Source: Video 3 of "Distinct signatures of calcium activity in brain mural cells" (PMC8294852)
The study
The authors use two-photon microscopy to record calcium in mural cells (smooth muscle cells and pericytes, which cover the outside of blood vessels) in the somatosensory cortex of adult mice, in vivo and in acute brain slices, and test how various stimuli affect it.

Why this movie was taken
It is one of a set showing unstimulated activity in each mural cell type; this one shows a capillary pericyte, a cell on a vessel beyond the 4th branch order. The mice are Pdgfrb-CreERT2;Rosa26<LSL-GCaMP6s>, so after tamoxifen the mural cells express the calcium sensor GCaMP6s (brighter when calcium rises); some astrocytes can also express it. Blood plasma is labelled with injected 70 kDa Texas Red Dextran. The text cites the movie for lightly anaesthetised mice (1.2% isoflurane); the caption says only in vivo. Panels, left to right: merge (GCaMP6s green, Texas Red red), TxRed alone, GCaMP6s alone. Recorded at 11.84 Hz, played at 45 fps; the printed clock runs from 00:00 to 01:28 (min:s). Scale bar 10 µm. No drug or stimulus is mentioned.

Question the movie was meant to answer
What does calcium do over time in the cell body and processes of an unstimulated capillary pericyte?

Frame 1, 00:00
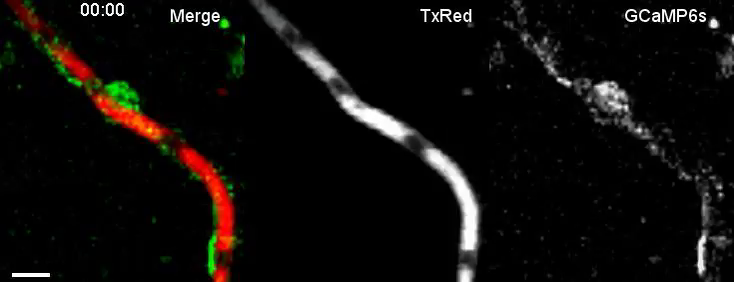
A capillary pericyte sits on the outside of a vessel only about 5 µm wide, its rounded cell body bulging from the wall and thin processes running along the tube in both directions. Beneath it, not labelled here, is the endothelium; inside, Texas Red dextran fills the plasma, and red blood cells exclude it, so the dark gaps in the lumen are cells passing almost in single file. In mural cells generally, calcium enters through plasma-membrane channels and is released from internal stores. It can drive actomyosin contraction, strongly in arteriolar smooth muscle, but more weakly and slowly, and less certainly, in pericytes this far down the capillary bed. The movie asks what this calcium does with no stimulus applied.

Calcium is already uneven at the start. GCaMP6s is moderately bright and patchy in the cell body and faint along most of the processes, but strong in a stretch of process roughly 10 µm long, some 50 µm along the vessel from the soma, and in a shorter spot beside the soma. These probably are local calcium elevations, although one frame cannot exclude thicker process or more sensor there, and the distant stretch could belong to a neighbouring pericyte. The lumen is open, with no obvious pinch at the bright stretch.

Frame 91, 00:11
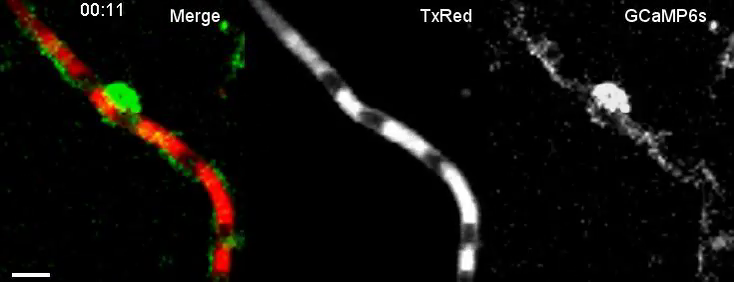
The pericyte carries a calcium rise along almost its whole visible length in about 3 s, then falls back to smaller, local signals, with no stimulus applied. GCaMP6s brightens from the distant stretch to the bend within the first second and along the segment towards the soma during 00:01. It enters the soma from that side as 00:02 begins and lights the far-side process by late 00:02. Between the bend and soma the front moves at roughly 30 µm/s, too fast for simple diffusion over this distance, so regenerative store release is likely. It crosses the bend, so the distant stretch probably belongs to this cell, although a coupled neighbour remains possible. The first bright spot was thus a calcium signal, not just thick process.

Afterwards the sites act more separately. The part of the segment near the bend and the far-side process brighten at 00:05, then a strand on the outer wall of the bend at 00:07, while the soma sinks until late 00:09. At 00:11 the soma jumps back near its first peak. In brain slices, such transients in mid-capillary pericytes need store release and Orai calcium entry, and largely not voltage-gated channels [PMC10164186]. The lumen shows no clear narrowing, and red cells keep passing.

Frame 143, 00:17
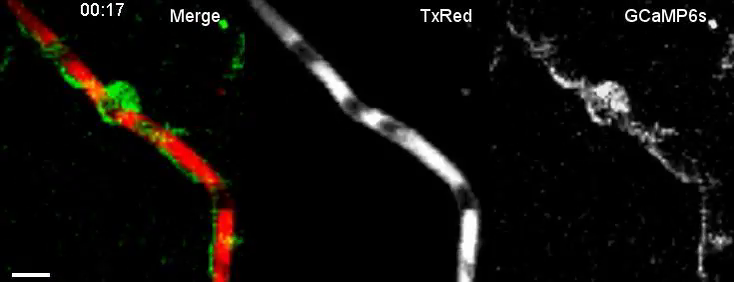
The pericyte now spreads calcium the other way: the soma leads, and processes on both sides of it follow. GCaMP6s already fills the soma at 00:11. Within about half a second the far-side process roughly doubles in brightness and the segment lights up to the bend, and the strand on the outer wall follows as 00:12 nears. The distant stretch stays dark, so this signal stops at the bend. Calcium probably spread outward from the soma, with store release in the processes carrying it on, so neither end of the cell always starts an event.

The next rise is more restricted. The soma sinks to a patchy level by 00:14 and is bright again at 00:15, about 3.5 s after its last peak, with only a brief brightening in the segment near the bend. As the soma falls, the distant stretch lights up at 00:16 and is weaker by 00:17, when the far-side process next to the soma and the thin loop wrapping the vessel beside it brighten. Such opposite changes argue against a shared focus shift and for partly separate compartments. Each fall within about 1–2 s suggests prompt clearance by pumps. Red cells keep passing and the lumen shows no clear narrowing.

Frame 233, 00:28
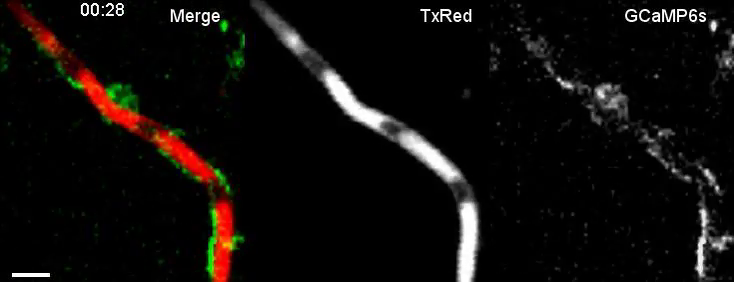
The pericyte makes two separate somatic calcium rises, each alongside a flare in a process next to the soma. The loop wrapping the vessel lights up at 00:17, brighter than at any time so far, with the adjoining far-side process. The soma then climbs, stays high through about 00:20 and sinks at 00:22 and 00:24 to levels as low as its earlier troughs. It peaks anew at 00:25 and is dim by 00:28. This second rise follows a strong flare of the far-side process by about half a second, so calcium may have spread from that process into the soma, although a shared trigger is also possible. The broad first rise could reflect repeated store release blurred by the slow sensor.

The distant stretch keeps its own schedule: it flares at 00:20, rises again at 00:24 together with the far-side process, and is strong at 00:26 and once more at 00:28. The strand on the opposite wall of the bend joins late in 00:26. The segment between soma and bend is modestly raised at 00:19–00:21 but dim during the second somatic rise, so no wave visibly links the soma to the distant activity. The lumen shows no clear narrowing and red cells keep passing.

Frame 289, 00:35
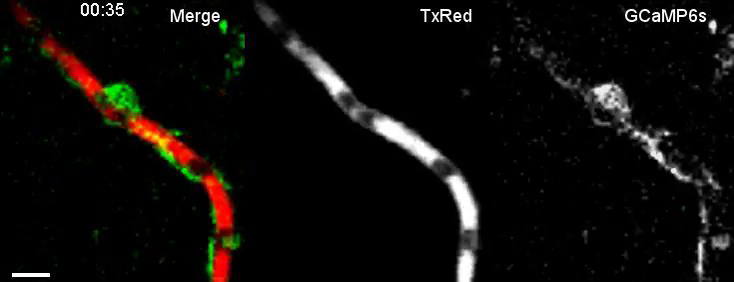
The pericyte exchanges calcium signals between its soma and adjoining processes, first from one side and then from the other. The far-side process flares at 00:29 while the soma is dim. About half a second later the soma brightens, first along its edge facing that process, and peaks at 00:30 as the flare fades. The soma is dim by 00:32–00:33. At 00:34 the part of the segment next to the soma and the soma's adjoining edge light up together. The signal then fills more of the soma and runs along the segment to the bend within about half a second, including patches lying across the lumen, as expected of a process that partly wraps the tube. By late 00:35 the segment is patchier and falling, while the soma stays raised.

Both events start at a junction between soma and process, so calcium probably spreads across it with the help of store release. In slices, depolarisation does not trigger such transients in mid-capillary pericytes [PMC10164186], which makes a voltage trigger less likely. The distant stretch keeps its own rhythm, nearly silent at 00:31 and strong at 00:33 while the soma is dim. Even beside the 00:34 event the lumen shows no clear narrowing, and red cells keep passing.

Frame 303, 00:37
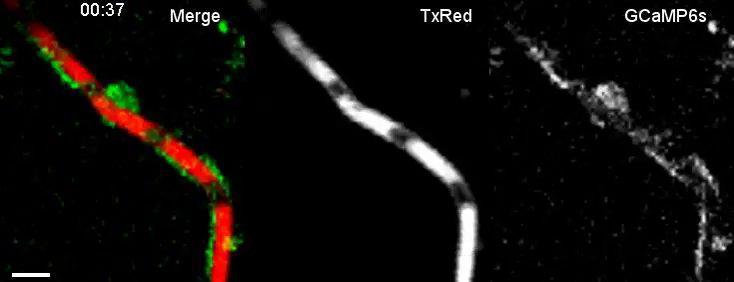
The pericyte lets its soma and the adjoining segment recover while calcium rises at two separate sites on either side of them. The segment towards the bend, which fired with the soma at 00:34, continues to fade through 00:36. The soma holds its level until about then and is dimmer and patchier by 00:37, so the two rose together but did not fall together. Local differences in clearance or continued calcium release could explain this, with the thin process perhaps clearing faster because of its larger surface relative to its volume.

By 00:37 a stretch of roughly 10 µm on the soma's far side has brightened, followed by the short strand on the outer wall of the bend. That far-side process led the soma at 00:29 but now rises as the soma falls, so neither site consistently drives the other. No signal is seen passing through the soma between the two sites, which favours local triggers. Red cells still pass, with no clear narrowing.

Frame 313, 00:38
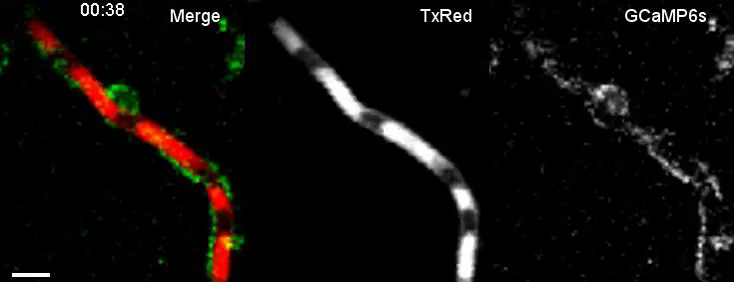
The pericyte brings calcium back down at both sites that had just risen, and no new site clearly takes over. The process on the soma's far side from the bend fades stepwise to a faint, broken line within about 1 s. The strand on the outer wall of the bend peaks at 00:38, slightly later, and is weakening by the end of that second. The quick fall in the far-side process again suggests prompt pumping out or re-storage, perhaps helped by diffusion along the process.

The soma keeps sinking too, losing nearly a third of its brightness in little over a second, and is left with a brighter rim around a darker centre that is probably the nucleus, from which the sensor is largely excluded. The far-side rise has thus ended without visibly recruiting the soma, strengthening the case for local control of weaker process signals. The lumen keeps its width beside the recovering process, and red cells still pass in single file.

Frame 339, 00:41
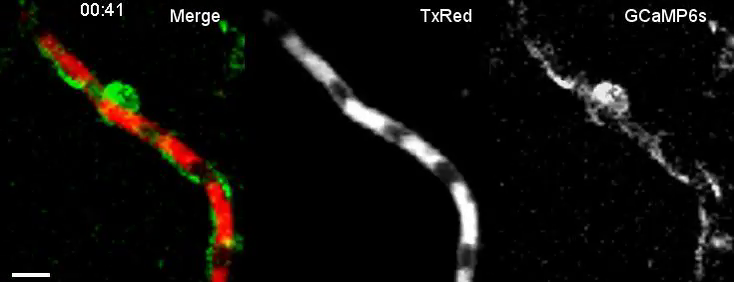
The pericyte raises calcium in its soma and its far-side process together, after activity at the bend has run its own course. The distant stretch beyond the bend lights up alone at 00:39 while the soma is dim, stays bright into 00:40 and fades by 00:41. As it fades, the strand on the opposite wall of the bend flares briefly, so even neighbouring strands are not synchronised; they may be separate compartments or belong to different cells.

The far-side process gives a small rise at 00:39, with a bright spot where it meets the soma, but the soma stays dim. At 00:41 both brighten within less than a second, the soma most strongly on its side towards that process. Calcium probably spread across this junction or was released from stores on both sides, so coupling seems variable, perhaps depending on signal size or store refilling. Thicker cytoplasm beside the nucleus could also explain the lopsided soma. The lumen still shows no clear narrowing, and red cells keep passing.

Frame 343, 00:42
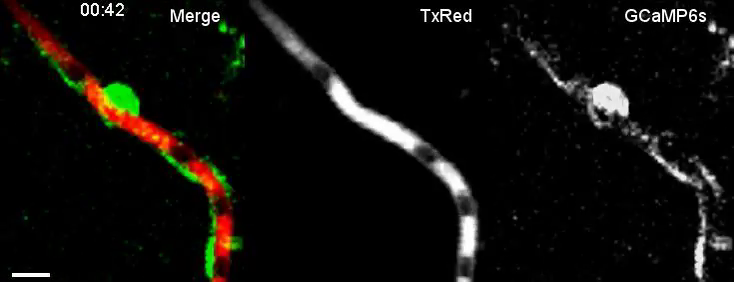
The pericyte's somatic calcium rise now fills the whole cell body. At 00:41 the soma was brightest towards the far-side process; half a second later, at 00:42, GCaMP6s is high right across it, and the thin loop of pericyte wrapping the vessel beside it is brighter too. The lopsided signal was therefore an early stage of a rise that swept across the soma, not just thicker cytoplasm there. Calcium probably spread by diffusion and further store release. The far-side process only flickers slightly lower. Near-saturated display now hides the nucleus.

The distant stretch beyond the bend fires again, about 3 s after its 00:39 event, brightening over roughly 10 µm within a quarter of a second, just as the soma fills. The segment brightens modestly at its end near the bend, but its part next to the soma barely changes, so no wave visibly links the two; a fast electrical signal or coincidence remains possible. The quick recurrence suggests a rapidly recovering local calcium source. Red cells still pass, with no clear narrowing.

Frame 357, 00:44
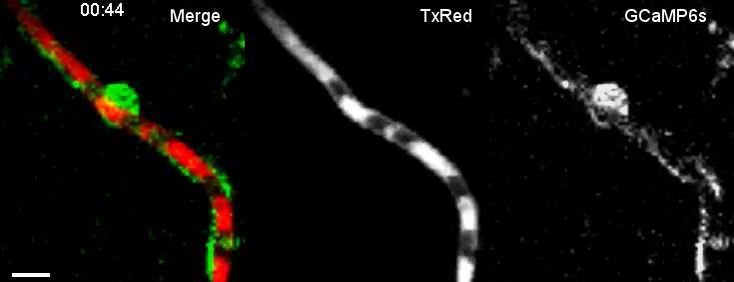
The pericyte begins clearing calcium from its soma, with its processes on different schedules. Somatic GCaMP6s stays high across the cell body through most of 00:43, then becomes patchy by 00:44, brightest along the side away from the vessel and darker where the nucleus probably sits. The segment towards the bend fades to a broken line over the same period. The far-side process stays raised alongside the soma, brightest late in 00:43, and then dims to little more than a spot within about half a second. Slower loss from the soma fits its larger volume per membrane area, though lingering store release or slow sensor decay could contribute.

The distant stretch holds its brightness through 00:43, then shrinks towards its far end, while the strand on the outer wall of the bend dips and flares late in 00:43, again out of step. Red cells pass at uneven spacing, from a long plasma-only gap to cells nearly touching, yet the lumen keeps its width, so this spacing need not reflect pericyte contraction here.

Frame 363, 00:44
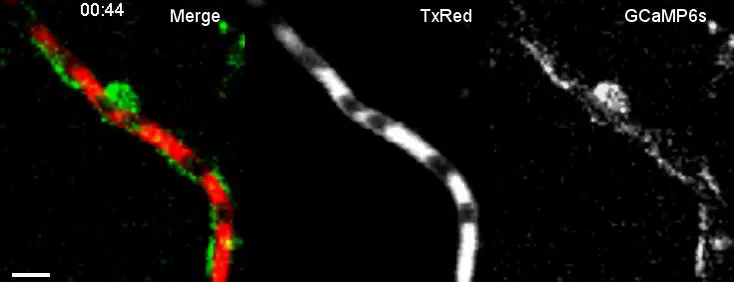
The pericyte keeps lowering calcium in its soma and distant stretch over these three-quarters of a second, while the far-side process rises again. Somatic GCaMP6s slips from a bright, patchy level to a dimmer, grainier one, the distant stretch loses part of the strong end it had kept, and the strand on the outer wall of the bend fades. Pumps are probably still removing calcium, but GCaMP6s's slow decay means that calcium itself may have fallen earlier. The far-side process, down to little more than a spot, brightens within about a quarter of a second along several micrometres and stays up to the end of the interval. Its rise as the soma falls is a new local signal, probably channel entry or store release within the process itself.

Red cells are rearranged almost completely from one frame to the next, so flow is too fast here to follow individual cells or judge their speed. The lumen keeps its width, giving no sign that the preceding somatic rise produced a delayed constriction.

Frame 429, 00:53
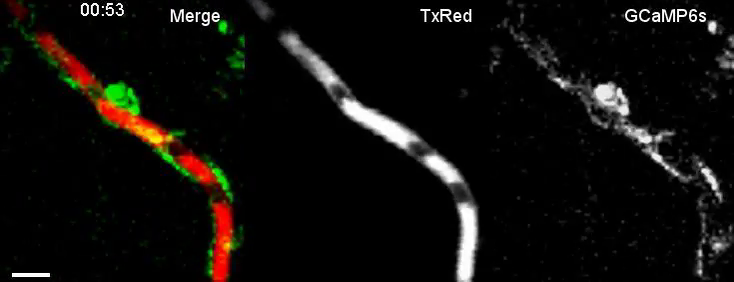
The pericyte keeps its soma at a moderate calcium level while signals visit one process after another, ending in a sharp event along the segment towards the bend. Somatic GCaMP6s stays raised until 00:47, when the segment brightens modestly. The soma dips at 00:48 and recovers at 00:49–00:50 together with the loop beside it. The strand on the bend's outer wall brightens late in 00:50, the distant stretch flares at the start of 00:51 and the far-side process is bright through 00:51, as the soma becomes patchier. Early in 00:53 the segment roughly doubles in brightness within about a quarter of a second, with fine branches reaching across the vessel. The outer strand, which had faded, flares with it, while the far-side process drops.

The soma changes little in this last event, unlike at 00:34, when it rose with the segment. The segment and outer strand probably share a trigger, such as local store release or channel entry near the bend, with only weak spread into the soma. The lumen keeps its width even beside the 00:53 event, and red cells keep passing.

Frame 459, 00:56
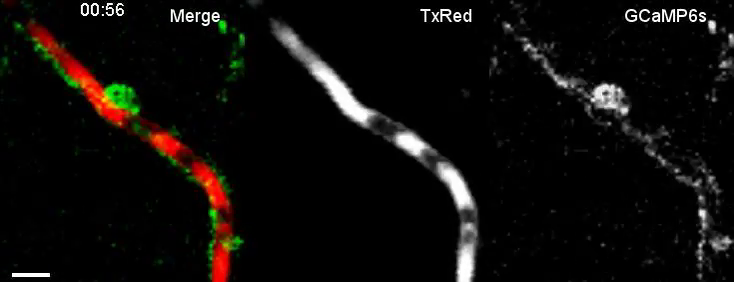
The pericyte lets the segment event of 00:53 die away, along with calcium in its soma, then raises somatic calcium alone. The part of the segment next to the soma fades first, while its part near the bend and the strand on the outer wall fade more gradually through 00:54 into 00:55, leaving a faint, broken line. The soma sinks over the same seconds, showing a darker, probably nuclear, centre, and reaches a patchy low early in 00:56. Recovery over about 2 s probably reflects pumps clearing each compartment, blurred by slow sensor decay. The fine branches across the vessel have probably lost calcium signal rather than retracted.

Within about half a second the soma then brightens by roughly half, first along its edge towards the far-side process, while the segment stays faint. The soma can therefore rise without recruiting the segment, just as the segment had risen with little response from the soma. The far-side process is only weakly raised, so the trigger may lie within the soma itself. The lumen keeps its width during and after the event, and red cells still pass.

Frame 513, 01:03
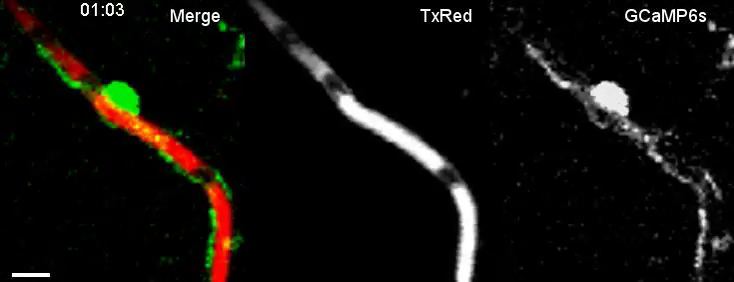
The pericyte builds a largely somatic calcium rise in two steps, then starts another that its processes share. The soma holds the moderate level reached at the end of 00:56 through 00:57 and most of 00:58. By 00:59 GCaMP6s fills the cell body, brightening first on its side towards the far-side process, and lights the thin loop wrapping the vessel beside it. The far-side process and the segment towards the bend respond only weakly. Calcium probably reached the loop from the soma, but little further. A sustained, moderate rise may have primed the larger release, for example through calcium-induced release from stores. The soma then declines unevenly to a patchy level by 01:02, more slowly than it rose.

As the soma nears that low, the far-side process and the outer strand at the bend brighten. By 01:03 the soma is full again, about 4 s after its last peak. The segment next to the soma is clearly brighter, including its fine branches, and the distant stretch is raised too. The far side led at 00:29 as well, but the 00:59 event needed no such lead, so the soma probably has its own trigger. The lumen keeps its width as red cells pass.

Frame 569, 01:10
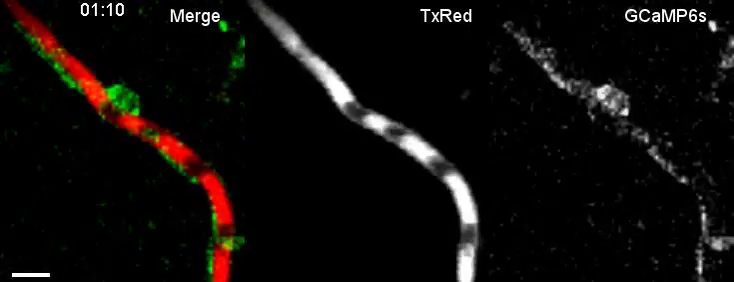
The pericyte completes another somatic calcium cycle, then enters a quieter spell. Somatic GCaMP6s falls from its 01:03 peak to a patchy level by 01:06. As it falls, at 01:05, the segment towards the bend brightens along most of its length, another local signal out of step with the soma. The soma refills by 01:07, stays high at 01:08 and is dim by 01:10. Peaks near 00:59, 01:03 and 01:07 make a short run about 4 s apart, perhaps set by store refilling or recovery of release channels; the earlier peaks were less regularly spaced, so this is no fixed clock.

The distant stretch flares over several micrometres just as the soma refills, while the segment between them barely changes, so no wave visibly links them. The distant flare is already weaker by 01:08, before the soma falls. The far-side process is raised at 01:07 and again late in 01:08, and still carries a faint line at 01:10, when the other compartments are low. A small labelled structure touching the vessel beyond the bend stays visible, arguing against a general loss of focus. Red cells are more closely spaced at the end, but the lumen shows no clear narrowing.

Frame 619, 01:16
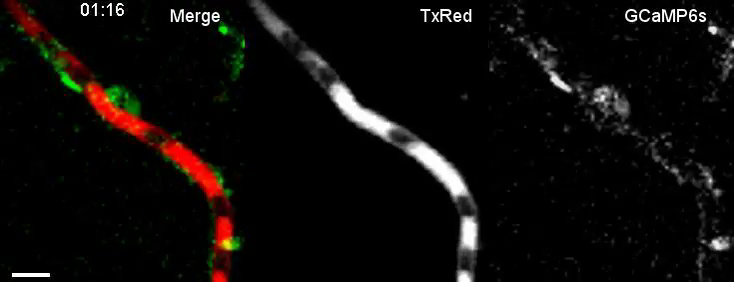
The pericyte ends its quiet spell by passing a calcium rise from the segment towards the bend into its soma. After the soma's 01:11 low, the part of the segment next to the soma more than doubles in brightness at 01:12, and the soma lights up first at the corner adjoining it. GCaMP6s then sweeps across the cell body in about half a second and fills most of it by 01:13, while the far-side process and the loop around the vessel hardly respond. Diffusion helped by store release could produce this spread. The soma is patchy by 01:14 and dim by 01:15. This peak comes about 6 s after the last, loosening the earlier 4 s spacing, as expected if each rise starts by chance once stores or channels have recovered.

By 01:16 the far-side process brightens along roughly 10–15 µm, most intensely in a stretch of about 6 µm just short of the soma, and the outer strand at the bend brightens too. The soma stays dim, so this signal stops at the junction, unlike the one from the segment at 01:12. The distant stretch meanwhile fades almost to background. Red cells keep passing, and the lumen beside the bright process shows no clear narrowing, though a slow response could come later.

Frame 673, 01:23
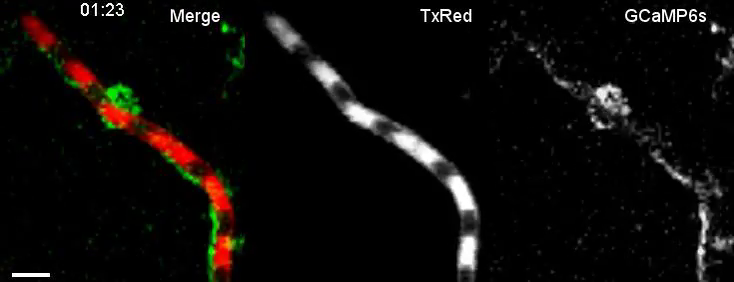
The pericyte lets the far-side signal recover, then sends another calcium rise from the distant stretch around the bend towards the soma. The far-side process is down to scattered spots by 01:18 and the soma stays dim until 01:20, apart from slight flickers, so that local signal triggered no prompt somatic rise.

At 01:20 the distant stretch brightens at the edge of the field. Through 01:21 the signal lengthens to nearly 20 µm, and by 01:22 the segment on the near side of the bend has joined, making a nearly continuous line. The front advances at about 10 µm/s, in the same direction as the opening wave but more slowly. Regenerative store release could carry it, although sites firing in sequence would look similar. Its crossing of the bend again suggests one cell, but two abutting processes remain possible. The soma and the loop beside it had already risen slightly at 01:21, from the far-side edge, before the front came near, so the spread did not trigger that small rise. By 01:23 the soma is a little brighter, while the segment is past its first peak and the distant stretch stays raised.

The lumen keeps its width, including beside the earlier far-side signal, so no delayed constriction appears.

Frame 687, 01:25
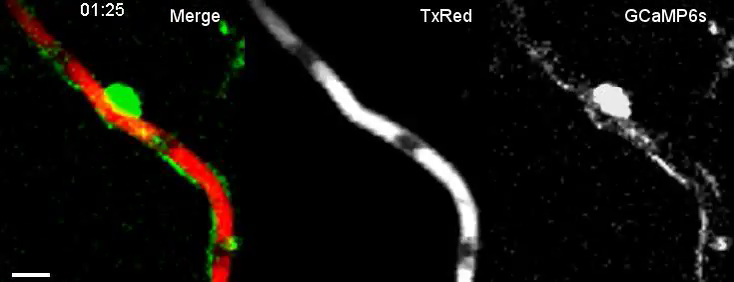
The pericyte extends the calcium rise along its segment up to the soma, which then loads with calcium in one rapid jump. The part of the segment near the bend brightens further late in 01:23, together with the outer strand, and the part next to the soma, including fine branches across the vessel, follows by 01:24. Within about half a second later in 01:24 GCaMP6s fills the cell body so brightly that the darker nuclear area is lost, and it is still full at 01:25, when the near segment is more than three times as bright as before.

The order, from bend to segment to soma, continues the spread that began in the distant stretch and suggests that calcium arriving along the process helped to trigger regenerative store release in the soma, perhaps with added channel entry. The final jump appears almost at once across the cell body, however, so a trigger within the soma is also possible. The outer strand fades and the distant stretch weakens, while the far-side process stays faint, so the spread remains selective and stops at the soma.

Red cells are sparser at the end, but flow continues and the lumen shows no clear narrowing.

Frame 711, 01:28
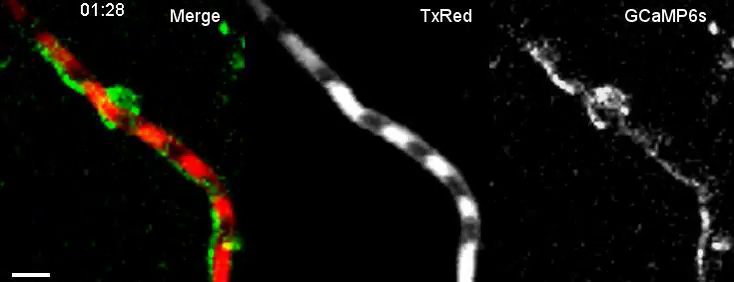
The pericyte clears calcium from its soma over about 3 s, then raises it in other compartments, the same alternation seen at 00:37. Somatic GCaMP6s stays full into late 01:25, turns patchy through 01:26–01:27 and ends as a bright rim around the probable nucleus, a much slower fall than the sub-second rise, partly because the sensor decays slowly. The segment towards the bend fades too. Late in 01:27 the far-side process, the loop around the vessel and the distant stretch all brighten within about a quarter of a second, although the segment between them stays low. By 01:28 the far-side signal is a strong line over 10 µm long. Such near-simultaneous onset with a quiet gap fits a shared trigger, an electrical signal or coincidence better than a wave through the segment.

Without a stimulus, then, soma and processes show recurrent, irregular calcium rises that sometimes stay local and sometimes spread through much of the cell. Red cells pass more closely spaced again, and the lumen shows no clear narrowing, so these signals have no visible effect on diameter here.

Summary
A capillary pericyte wraps a vessel about 5 µm wide with its bulging soma and thin processes. Calcium, probably entering through channels and released from stores, rises and is cleared repeatedly with no stimulus. The movie opens with a wave: the signal runs from the distant stretch around the bend, through the soma and into the far-side process in about 3 s. A slower spread in the same direction precedes the somatic jump at 01:24. At 00:11 the soma leads and both neighbouring processes follow. The soma also takes up rises beginning in the far-side process (00:29–00:30) or at its junction with the segment towards the bend (00:34, 01:12). Other signals stay local, such as the distant stretch at 00:39, the segment at 00:53 and the far-side process at 01:16. Somatic peaks are irregular, with a short run about 4 s apart near 00:59, 01:03 and 01:07. By 01:28 the soma is dimming while the far-side process and the loop beside the soma are bright. Red cells keep passing, and the lumen shows no clear narrowing.

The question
The movie largely answers it for this cell. In this unstimulated pericyte, calcium fluctuates repeatedly and irregularly in both soma and processes. Somatic rises last from about a second to several seconds; process signals are usually shorter, and either stay local or spread to their neighbours. Compare 00:01–00:03 (spread along the cell), 00:37 (far-side process bright, soma falling), 01:12 (segment into soma) and 01:16 (far-side process bright, soma dim). Opposite changes in one frame argue against movement or focus drift as the cause. It is one cell, so it cannot give typical rates, the calcium source or the effect of anaesthesia. The waves crossing the bend suggest that the distant stretch belongs to this cell, but a coupled neighbour is not excluded.

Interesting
1. Calcium can travel through much of the cell: at roughly 30 µm/s between bend and soma in the opening wave, and about 10 µm/s at 01:20–01:22. Regenerative store release is likely, since slice work finds that such transients need IP3 and ryanodine receptors and Orai entry, and largely not voltage-gated channels [PMC10164186]. Fairly confident about the ordered spread, less about the mechanism. Test: faster line scans with sparse membrane labelling, and block of IP3 or ryanodine receptors.

2. The junction between soma and process passes signals only sometimes. The strong far-side flare at 00:29 was followed by the soma within about half a second, but the weaker one at 01:16 was not. This could mean a threshold set by signal size or store refilling. Moderate confidence, from few events. Test: graded uncaging of calcium or IP3 in one process while imaging the soma.

3. Calcium peaks were not followed by narrowing: averaged over peaks, lumen width stayed within about 1–2% over the next several seconds. In the study's precapillary movie the vessel visibly constricts. Thin-strand pericytes contain little contractile α-actin and at most contract slowly [PMC7775489], so these signals may be too brief or serve another role. Fairly confident for large changes; the display is bright enough to hide subtle ones, and a slow apparent widening of about 0.4 µm between the soma and the bend could be slight drift. Test: event-triggered diameter averages over many cells, and sustained optogenetic activation.

